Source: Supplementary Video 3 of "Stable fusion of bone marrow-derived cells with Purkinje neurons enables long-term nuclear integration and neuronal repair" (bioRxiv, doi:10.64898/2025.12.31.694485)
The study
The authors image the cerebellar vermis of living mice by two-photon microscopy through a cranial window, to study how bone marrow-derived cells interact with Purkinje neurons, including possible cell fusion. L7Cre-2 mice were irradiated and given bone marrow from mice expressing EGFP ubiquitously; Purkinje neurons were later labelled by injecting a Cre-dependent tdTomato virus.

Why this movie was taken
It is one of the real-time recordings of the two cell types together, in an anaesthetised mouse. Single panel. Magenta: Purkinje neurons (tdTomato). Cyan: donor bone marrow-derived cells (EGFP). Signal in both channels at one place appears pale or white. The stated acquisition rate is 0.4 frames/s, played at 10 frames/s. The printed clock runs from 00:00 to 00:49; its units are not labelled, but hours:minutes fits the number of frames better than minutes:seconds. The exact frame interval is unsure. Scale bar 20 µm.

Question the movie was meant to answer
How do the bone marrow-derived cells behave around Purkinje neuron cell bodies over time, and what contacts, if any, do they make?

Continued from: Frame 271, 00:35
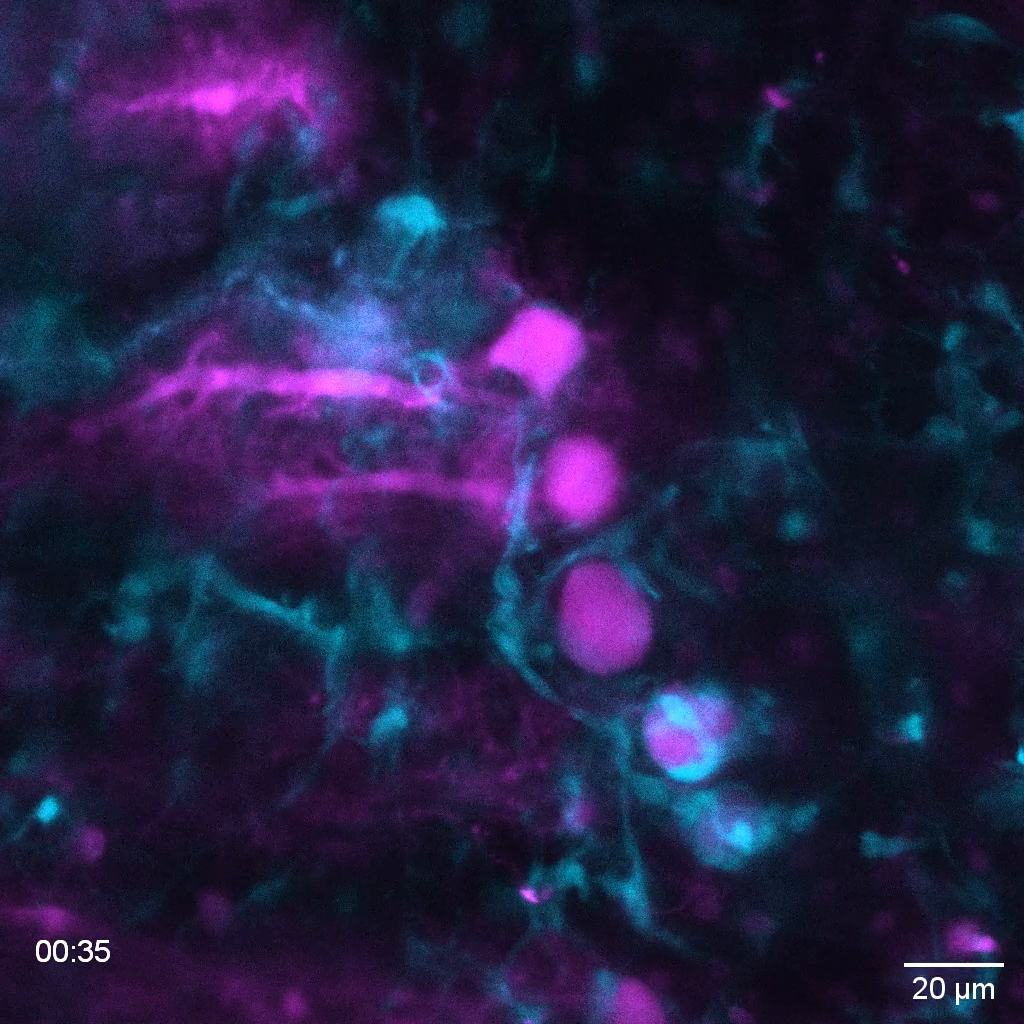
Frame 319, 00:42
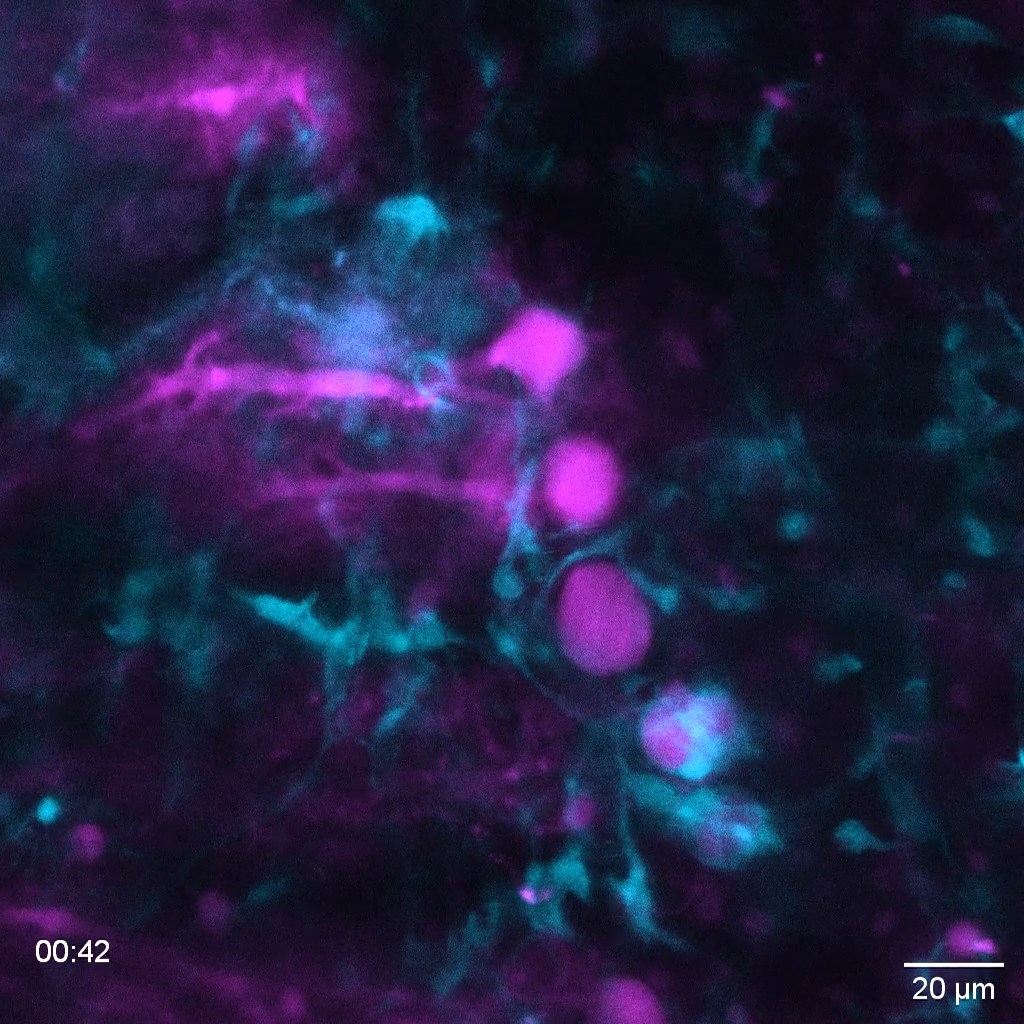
The donor cytoplasm has shifted again at both enclosed bodies, and their tdTomato compartments survive. In the upper body, the sharp EGFP clefts blur as EGFP gathers on the granule-layer side, while tdTomato lobes occupy the opposite edge. In the lowest body, EGFP thins over the middle, so a faint rounded tdTomato area shows through again. The tdTomato itself has not brightened, and it keeps its place while donor cytoplasm moves around it: the outward arm is gone, and the process already lying between the two bodies thickens into a stalk. A macrophage remodelling over a fixed neuronal body or its remains fits this well, though a focus change could contribute, and fusion is not excluded.

Around the nearest EGFP-poor soma, the long process on the molecular-layer flank thins by mid-interval, while a blunt process forms on the granule-layer side. A neighbouring donor cell in the molecular layer thickens and its bright body shifts about 6 µm toward this soma. Cerebellar microglia are known for such motile cell bodies (PMC10198441), so the whole cell, not just its processes, may be surveying. The soma stays smooth with no obvious EGFP. Donor processes spread again beside the small tdTomato fragment, which persists, so contact still has not cleared it.

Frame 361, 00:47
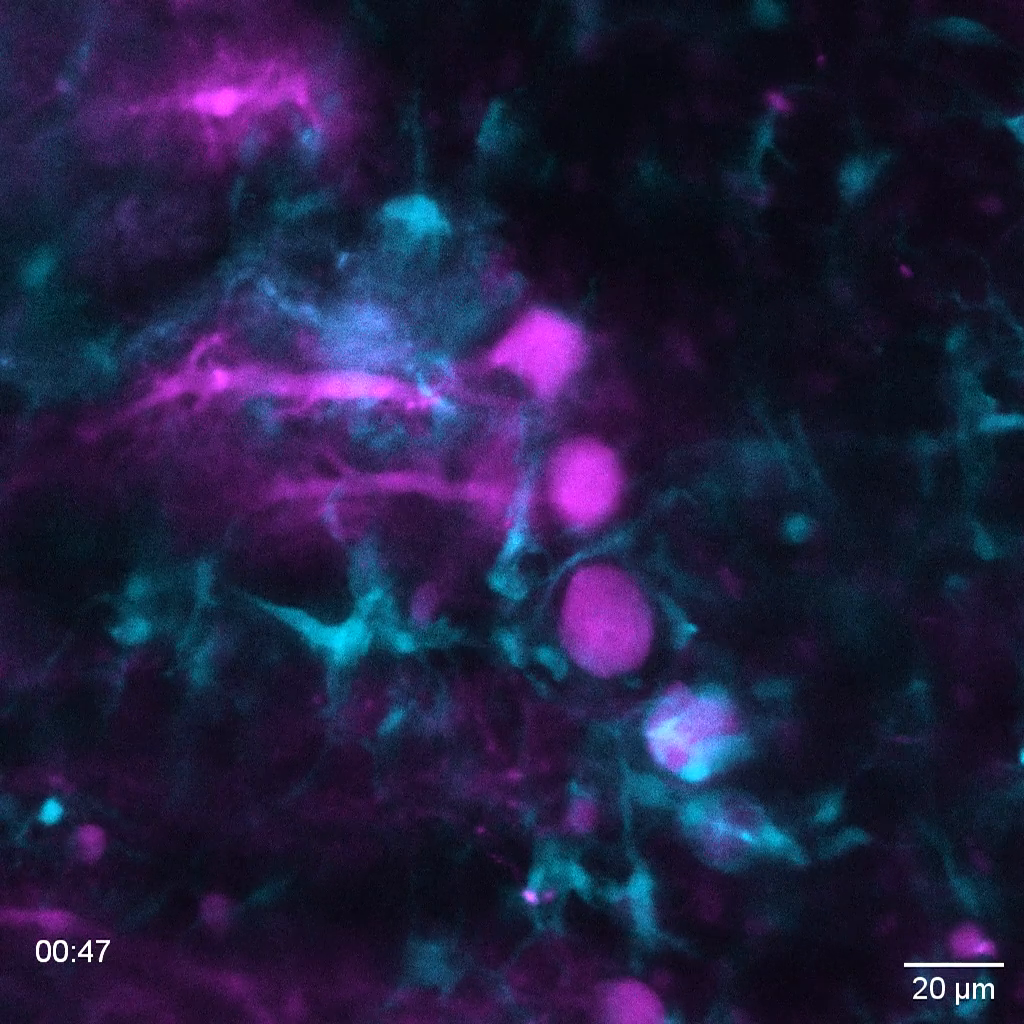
The donor cell covering the lowest body stretches across it. Its stalk toward the gap between the bodies thins somewhat but stays, while a pointed arm grows on the granule-layer side toward another donor process, giving the EGFP a spindle outline. The faint, rounded tdTomato stays beneath it in the same place, so donor cytoplasm is moving over, or around, tdTomato-bearing material that does not move with it. In the upper body, a sharp EGFP wedge forms late and reaches the molecular-layer edge, reducing the tdTomato lobe there to a small island. Elsewhere in that body the two signals now overlap more broadly and the old boundaries weaken. That could mean thin layers stacked through the plane, or some real mixing; wrapping or engulfment still looks likelier, with fusion unresolved.

Around the nearest EGFP-poor soma, donor processes thicken on the molecular-layer side and lengthen along the granule-layer flank, but the soma stays smooth. The donor cell in the molecular layer loses its ruffle and shifts its bright body about 5 µm nearer the row, compacting at the front and trailing a thin thread, as a cell moving its body would. The ring on the dendrite dims, as it did earlier before recovering, so this says little about the contact.

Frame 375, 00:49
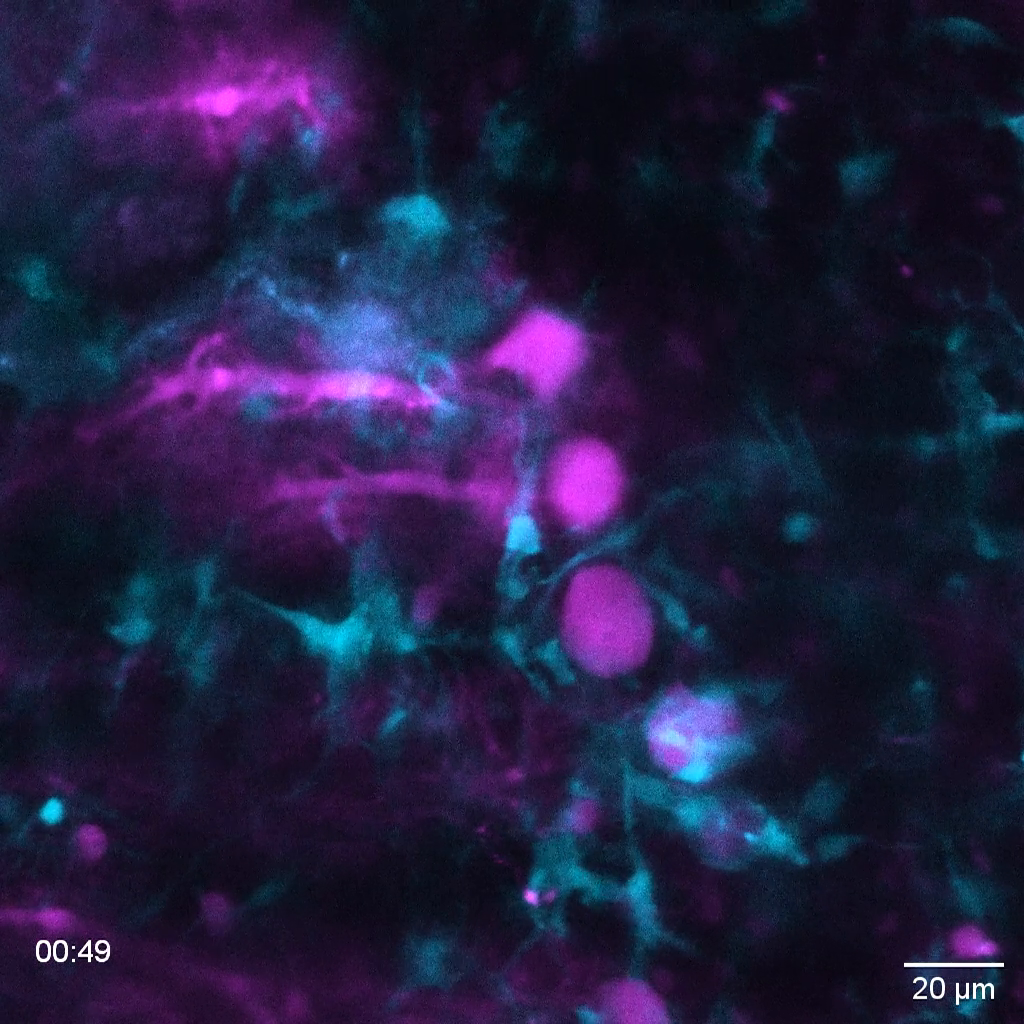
The donor cells are still redistributing their cytoplasm as the recording ends, without visibly changing the smooth Purkinje neurons they touch. On the molecular-layer side of the two smooth, EGFP-poor somata, one donor cell steadily gathers EGFP from its blunt lower end into a compact bright swelling about 8 µm further back along its stalk. This suggests partial retraction or cytoplasmic flow. The dark, round space it has bordered since the first frames remains below the swelling, perhaps a vacuole or an unlabelled cell between its processes. The process on the granule-layer flank of the lower soma lengthens slightly, yet that soma gains no obvious EGFP.

In the upper enclosed body, the EGFP wedge softens and the two signals overlap over much of the interior, but the tdTomato island survives. The lowest body keeps its spindle-shaped donor covering over a faint rounded tdTomato interior. Neither has become evenly double-labelled, so wrapping or engulfment still looks likelier than full cytoplasmic mixing, with fusion unresolved.

The ring on the dendrite partly recovers its outline; it is a lasting contact that drifts in and out of clarity, and no uptake of dendrite is visible.

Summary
In this Purkinje cell layer, tdTomato-labelled neurons stay in place while EGFP-labelled donor cells, probably marrow-derived macrophages, continually remodel around them. At 00:00, donor cytoplasm already encloses the two lowest tdTomato-positive bodies, while neighbouring somata carry little EGFP. A donor patch on the topmost soma disappears by 00:09 and leaves no EGFP. Between 00:05 and 00:17 a rod-shaped donor process crosses the gap between two smooth somata and joins a donor cell on the molecular-layer side; another arm stays, forks by 00:23 and is slender by 00:42. These neurons remain smooth and gain no obvious EGFP through 00:49.

Within the enclosed bodies, EGFP and tdTomato shift but never become even. The lowest has an angular collar at 00:13, tdTomato lobes divided by EGFP at 00:23, a thickened stalk at 00:42 and a spindle-shaped donor covering at 00:49, while its dimming tdTomato stays in place. The upper body goes from a sharp cap to divided lobes (00:29), then to broader overlap (00:47). Such restlessness suits macrophages touching, wrapping or engulfing neuronal material. Slow drift moves the tissue 1–3 µm and changes the focal plane, so some gains and losses are probably optical. Rates depend on the unlabelled clock.

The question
The movie answers this partly. Donor cells are active and contact Purkinje neurons unequally: processes come and go beside smooth somata (00:13, 00:42, 00:49), whereas two bodies are closely enclosed from the first frame. Separate, shifting EGFP and tdTomato regions (00:13, 00:23, 00:42) favour wrapping or engulfment over full mixing. In another recording of this study, a double-labelled Purkinje neuron carries both markers almost evenly through its soma and on into its dendrite, unlike these bodies; in earlier histology too, fused neurons had EGFP throughout soma and dendrites and normal shape (PMC5954067). However, one plane cannot separate overlap from uptake, the enclosed bodies may not be intact neurons, and enclosure began before filming. No fusion event, complete engulfment or neuronal death is seen, and fusion remains possible.

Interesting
1. A thin, beaded process beside the uppermost stained dendrite carries both markers from 00:00 and can be followed for over 40 µm by 00:35. It keeps its path while donor processes move, so it may be the dendrite of an already fused neuron whose soma is out of plane. Donor and neuronal processes running together could look similar. Confidence is low to moderate; a z-stack followed to the soma would test it.

2. The lowest enclosed body keeps its tdTomato in place while donor cytoplasm reshapes from collar to spindle (00:13–00:49). It may be a wrapped neuron or its remains, or a stationary phagocyte holding neuronal material. Confidence is low. Repeated z-stacks, then macrophage, Purkinje and lysosomal staining or electron microscopy of the same cell, would distinguish these.

3. A donor ring about 7 µm wide stays on one dendrite, dimming and recovering (00:00, 00:23, 00:35, 00:49), while a donor cell on the molecular-layer side has an EGFP cap and thin rim around a dark, round space (00:00, 00:23). The ring could be a stalled phagocytic cup or stable contact; the second cell may enclose an unlabelled cell or hold a large vacuole. Confidence is low. Volumetric imaging with phosphatidylserine and nuclear reporters would help.

